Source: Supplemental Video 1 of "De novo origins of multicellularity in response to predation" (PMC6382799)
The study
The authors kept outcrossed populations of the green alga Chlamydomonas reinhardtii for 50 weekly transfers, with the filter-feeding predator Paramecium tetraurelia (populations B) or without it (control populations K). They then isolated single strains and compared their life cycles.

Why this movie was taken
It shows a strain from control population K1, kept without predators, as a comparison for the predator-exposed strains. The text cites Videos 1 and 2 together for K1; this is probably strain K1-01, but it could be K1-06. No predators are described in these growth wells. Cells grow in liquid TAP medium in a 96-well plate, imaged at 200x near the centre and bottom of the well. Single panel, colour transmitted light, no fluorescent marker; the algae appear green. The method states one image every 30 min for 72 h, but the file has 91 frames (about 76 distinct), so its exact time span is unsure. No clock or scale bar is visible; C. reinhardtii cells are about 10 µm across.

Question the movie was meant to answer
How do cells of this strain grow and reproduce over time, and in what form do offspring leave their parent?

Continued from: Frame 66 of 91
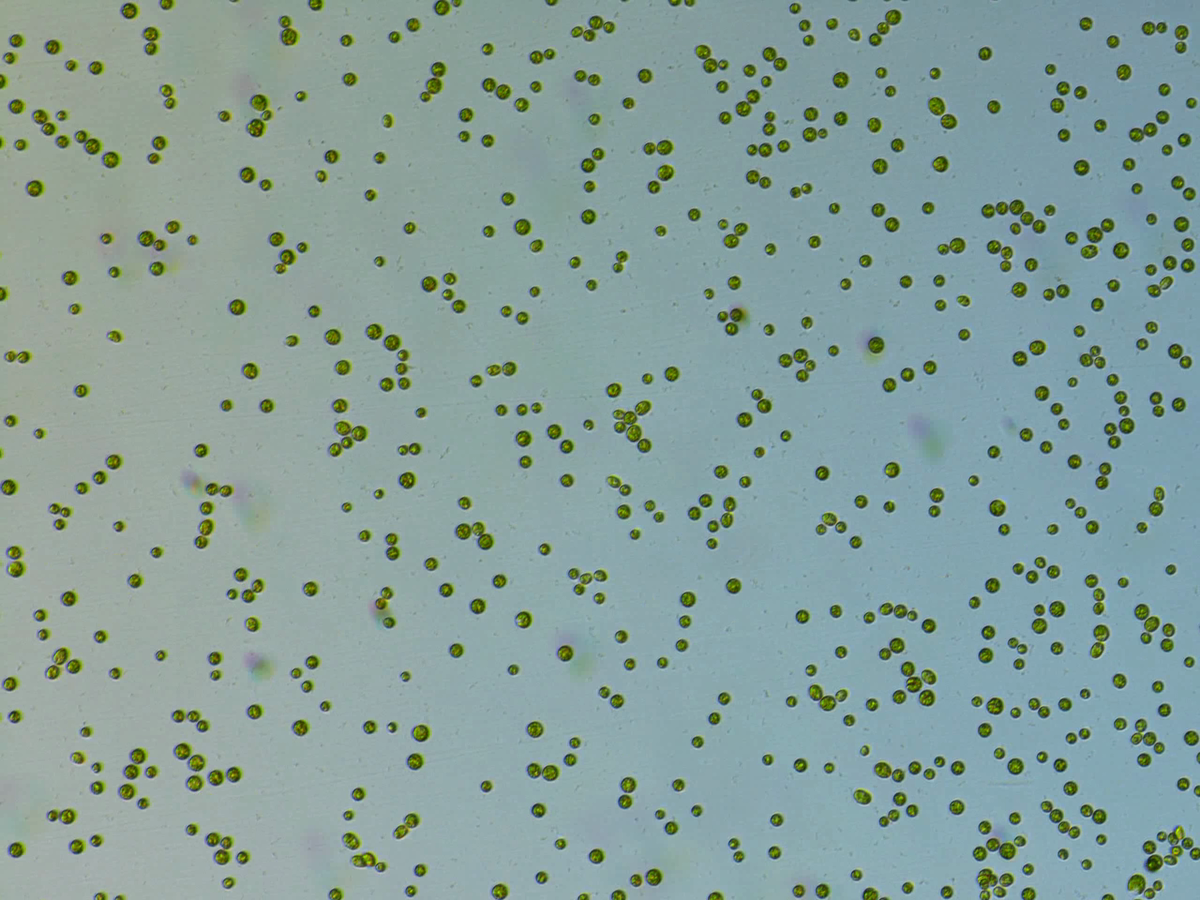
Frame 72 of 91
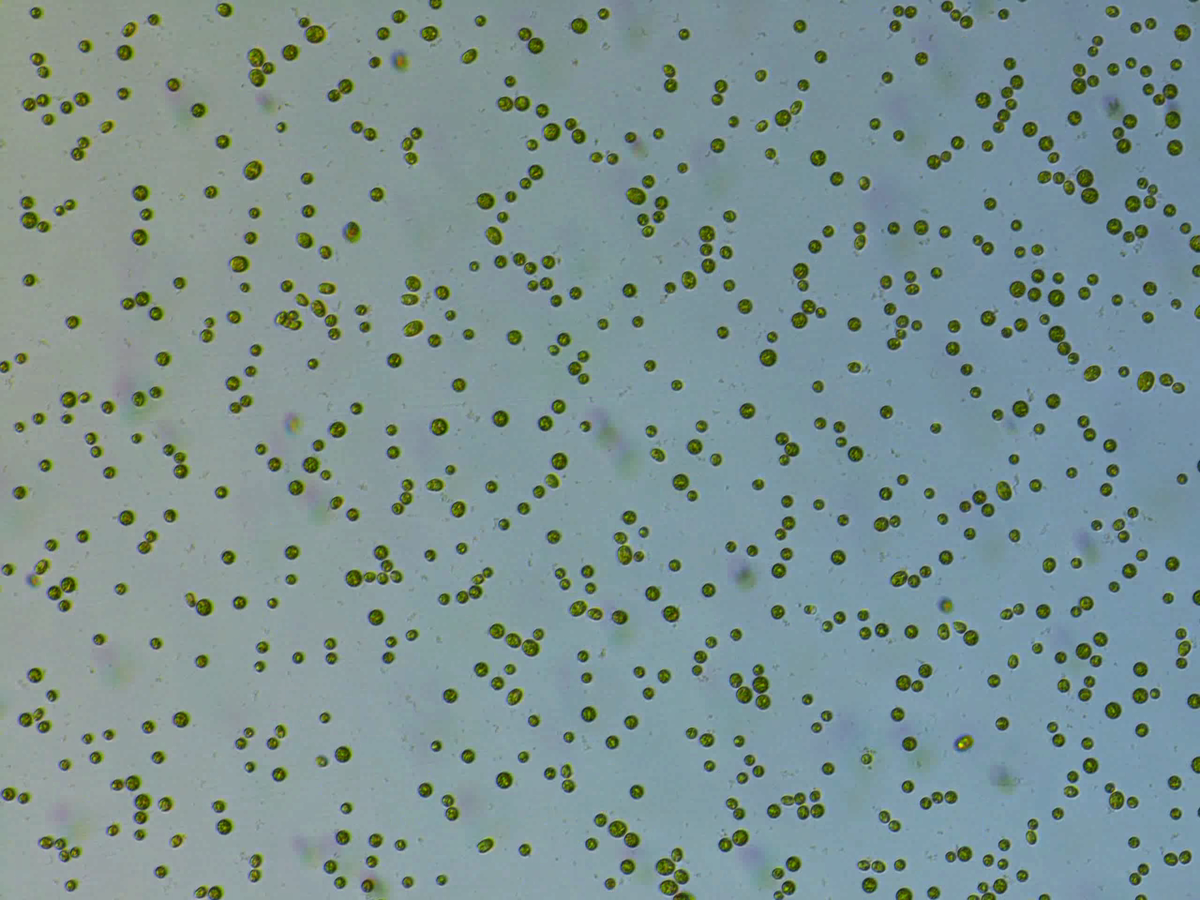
The floor population is now in rapid exchange while it recovers and grows. Few cells can be matched from one frame to the next, and neighbours move differently, so most probably swim or glide on their flagella between images. Medium movement may add to this, and flagella are unresolved. Cells in view thin to roughly 510-550 around frames 68-69, then climb to about 700 by frame 72. I suggested reduced swimming or flagellar loss behind the earlier influx; this turnover weakens lasting immobility as the general cause. A few cells do stay, including the upper-right one settled since about frame 61, which keeps its place and enlarges slowly.

Large round cells sit among many small ones, as expected from asynchronous growth and division, and a few large cells look internally divided. A loose patch of small and oval cells left of centre at frame 72 could be newly hatched siblings, but its origin was not captured. Because mothers cannot be followed to their daughters, these counts cannot give a division rate. Small groups stay a minority, and no large attached colony builds up even at this density, which still favours single-cell release.

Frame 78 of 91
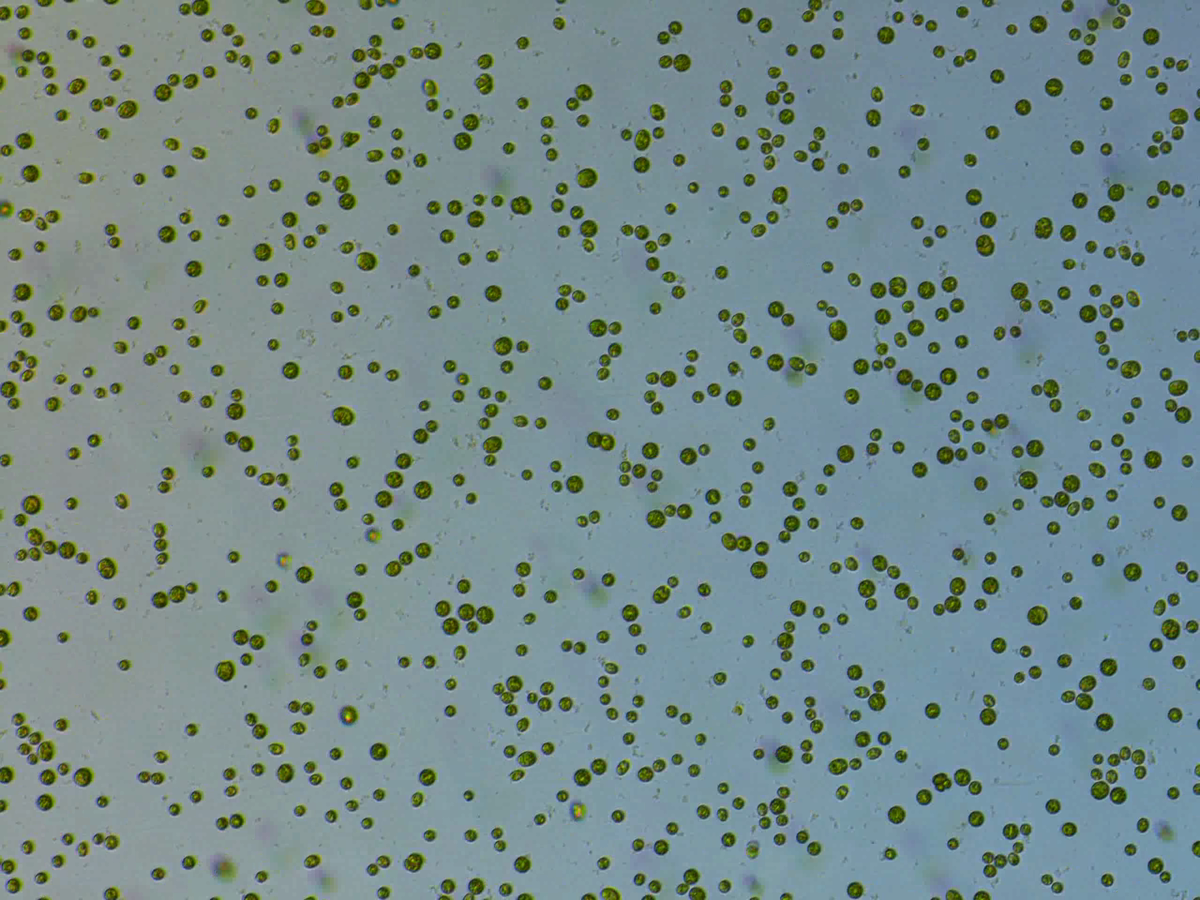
The floor population still grows in number, though more slowly, and its cells have also become larger. Cells in view rise from about 700 to about 850, and almost none can be matched between neighbouring frames, so the turnover noted earlier persists and probably still reflects motility plus settling.

Cells at least a third wider than the typical cell rise from about 5% to about 15%, while the share of small cells falls. Growth through G1 is therefore outpacing hatching on the floor, unless large cells settle preferentially. A few large cells appear lobed or partitioned inside, consistent with multiple fission. The settled upper-right cell also keeps enlarging without dividing. No hatching can be followed. Small sets, such as four similar round cells side by side below centre, could be siblings or chance neighbours. Faint, pale fragments lie between cells; some may be shed mother walls, but debris or bacteria are equally possible. Single cells still dominate despite the crowding, with no large attached group.

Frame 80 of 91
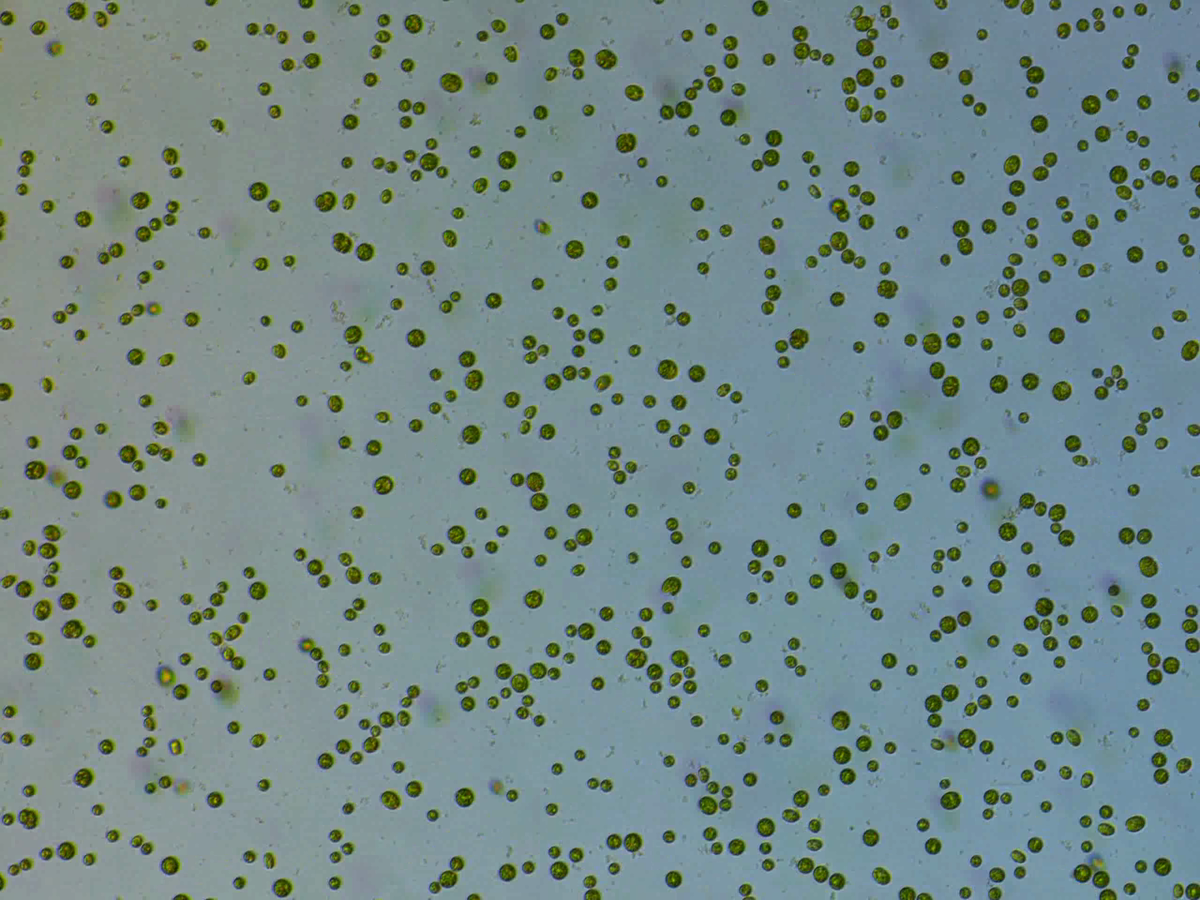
The floor population pauses in its rise while individual cells keep exchanging. Cells in view dip from about 850 to about 750, so departures briefly exceed arrivals and hatching, and almost no cell can be matched. A faint mark on the well floor stays in place, as does the large upper-right cell settled since about frame 61, so the other cells themselves, and not a shifted field, are moving. Swimming or gliding remains the likeliest cause, though flow could contribute.

The small sets do not persist either. The four round cells below centre and the patch of small cells near the lower right are not recognisable by frame 79, which argues against durable attachment, although an intact group could also have moved away. A new quartet of small cells near the right edge at frame 80 could be fresh siblings or chance neighbours.

Large round cells still mix with small ones, consistent with asynchronous growth and fission, but no mother can be followed through hatching.

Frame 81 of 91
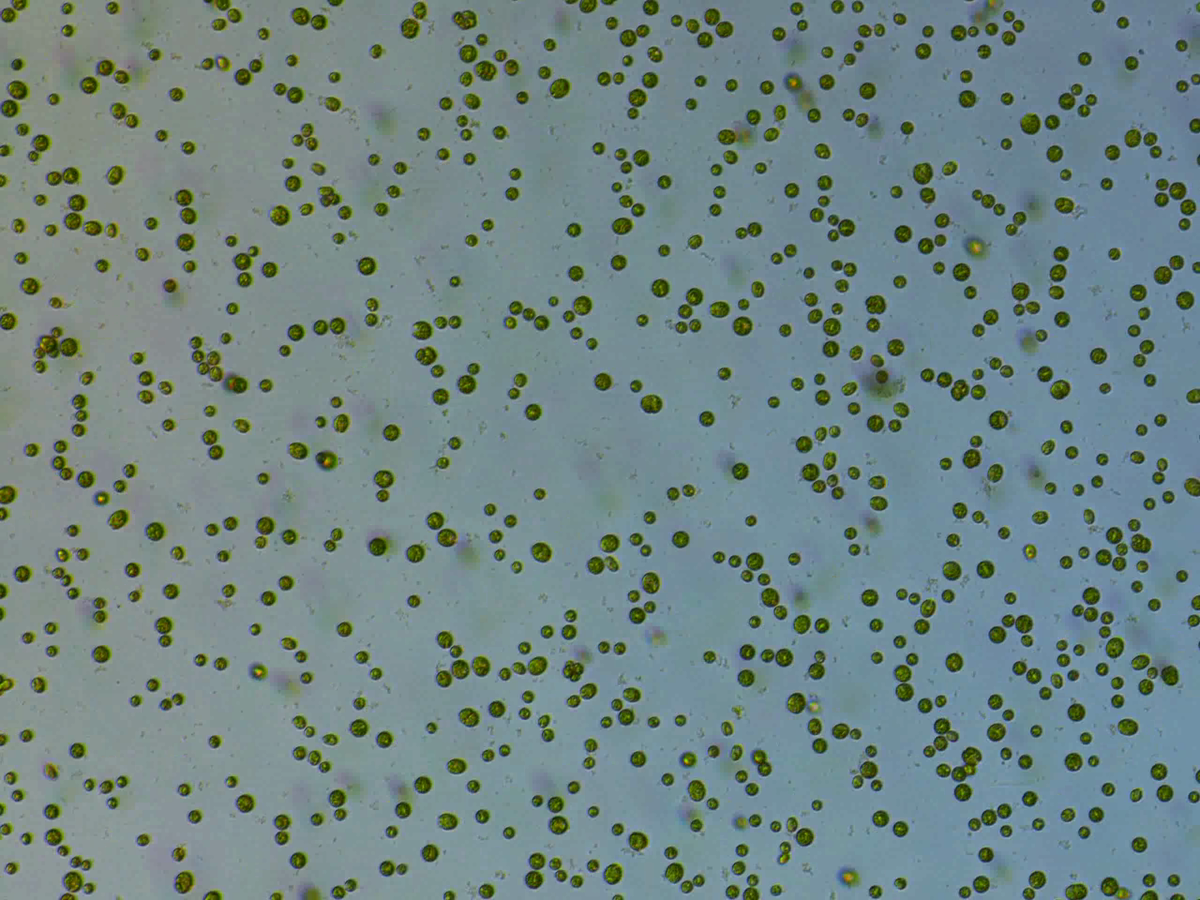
The floor population is near its recent level, with about 820 cells in view, and its members are replaced almost completely within one interval. The small quartet near the right edge is no longer recognisable, so it was either a chance grouping, a brood that separated, or a group that moved away intact.

The pale clumps of debris between the cells also seem rearranged. Debris has no flagella, so medium movement, or stirring by swimming cells, probably contributes more to this exchange than I allowed when I named swimming or gliding as the likeliest cause. It does not carry everything, because the large upper-right cell keeps its place, probably stuck to the floor.

Large round cells, small cells and paler ovals still lie side by side, and a few compact bodies on the right side look lobed, as expected if some mothers are cleaving while others grow. Their release cannot be followed. Single cells still predominate, with no large attached group, consistent with siblings eventually separating.

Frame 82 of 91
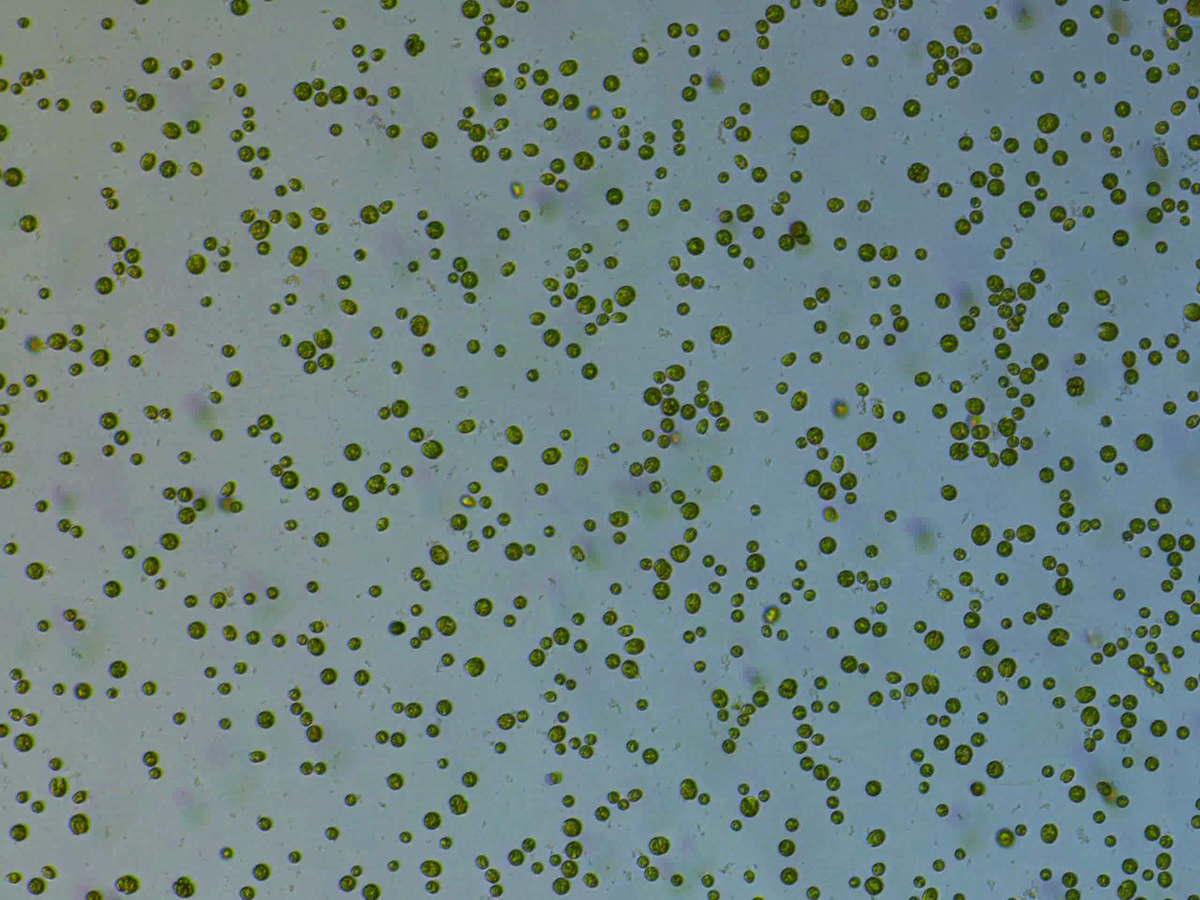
The floor population changes little in number, at about 840 cells, and keeps its near-complete turnover, but its members now lie more unevenly, with loose gatherings right of centre and near the middle that were absent one interval earlier. These gatherings are unlikely to be single broods. Daughters of one multiple fission should be small and similar in size, whereas here large round cells, small cells and lobed bodies lie together, many with clear gaps between them. Cells probably came together by swimming, settling or medium movement, perhaps with weak adhesion; a few small neighbours could still be siblings.

Cleavage shows more clearly than in recent frames: one compact body at the lower left of the right-hand gathering and another just to its right are each divided into about four or more lobes, as expected of mothers whose daughters have not yet separated. Neither can be traced back to an earlier mother, and their hatching is not seen. Single cells remain the predominant form.

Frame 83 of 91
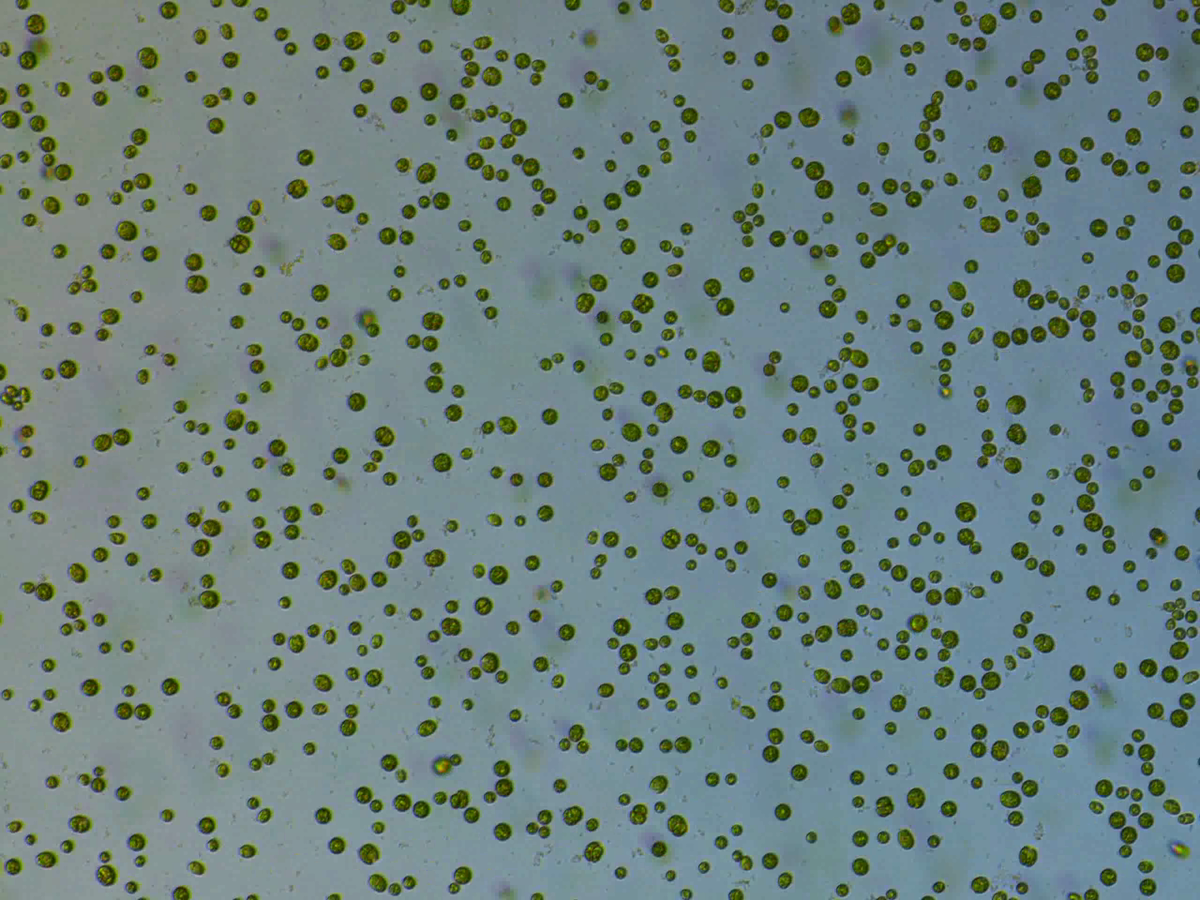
The mixed gatherings seen one interval ago have come apart, so their cells were not durably attached. The large round cells, small cells and lobed bodies that crowded right of centre and near the middle are now spread out. The population is up slightly, to about 900 cells, with almost none matched to its earlier position. A faint line on the well floor keeps its place, so the cells themselves moved, by swimming, gliding or medium movement. This makes the weak adhesion I suggested less likely, though brief sticking is possible.

Large mothers are now more than a quarter of the cells, against about 15% at frame 78, so growth still runs ahead of hatching, or large cells settle preferentially. A few bodies, including one right of centre below mid-height, look lobed or partitioned. The two cleaving bodies noted before cannot be found again; they could have hatched or moved away intact. A tight set of small, pale cells at the left edge and a looser one at the right edge may be fresh broods, but their origin was not captured. Single cells still predominate.

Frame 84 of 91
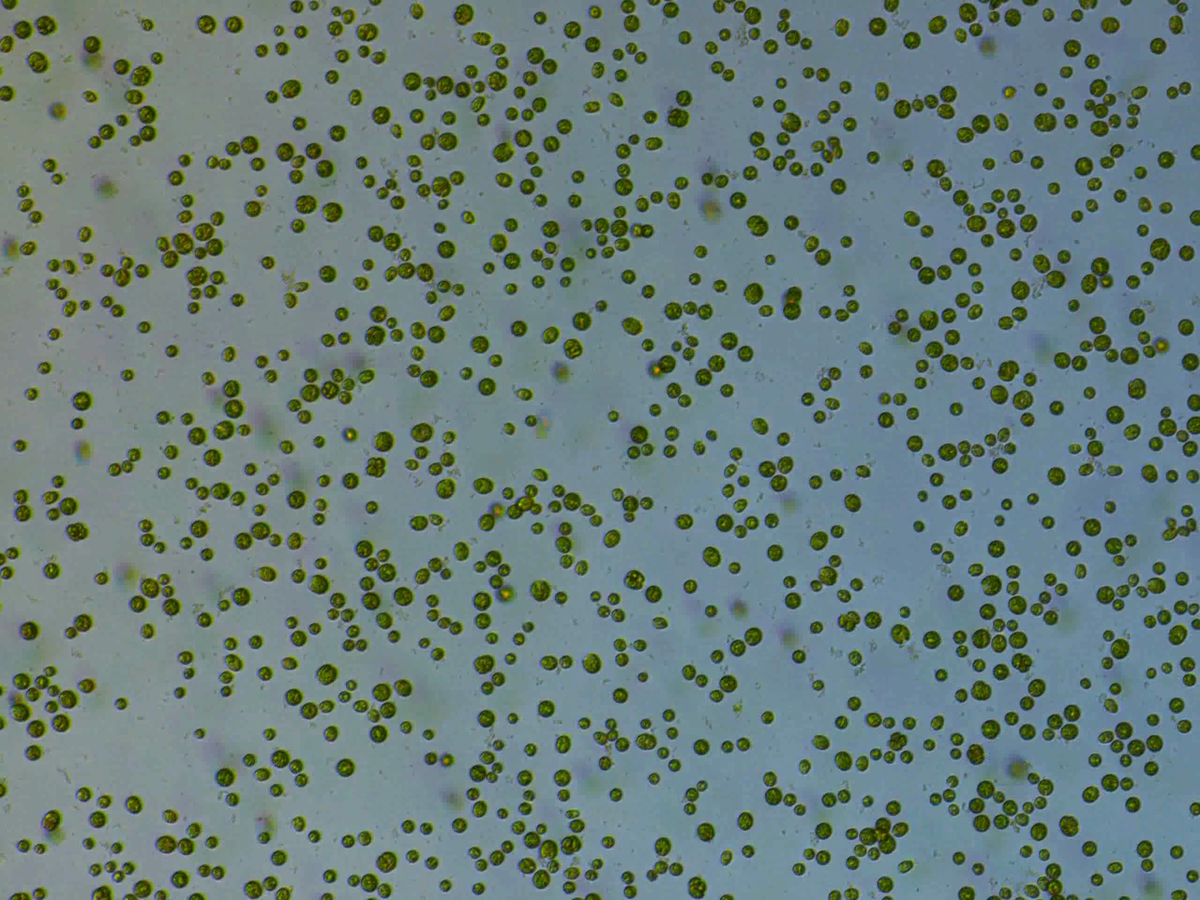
Multiple fission is still running within the crowded floor population, and it shows more clearly here than one interval ago. At least three compact bodies in the lower right are notched into several lobes, and another left of centre looks like a tight quartet, as expected of mothers that have cleaved but not yet released their daughters. Large round cells, small cells and pale ovals surround them, so growth, cleavage and probably recent hatching still overlap. Because almost no cell can be matched across the interval, these dividing bodies may have arrived already cleaved, and they do not prove a synchronous wave.

About 1,100 cells are in view, roughly a fifth more than one interval ago, so the slow rise has quickened. The newcomers are of all sizes and small cells are no larger a share than before, which points to arrival more than to fresh hatching on this patch. The possible fresh broods at the left and right edges are no longer recognisable; they may have separated or moved away intact. New loose gatherings again mix cell sizes, which fits encounter better than single broods. Single cells remain predominant.

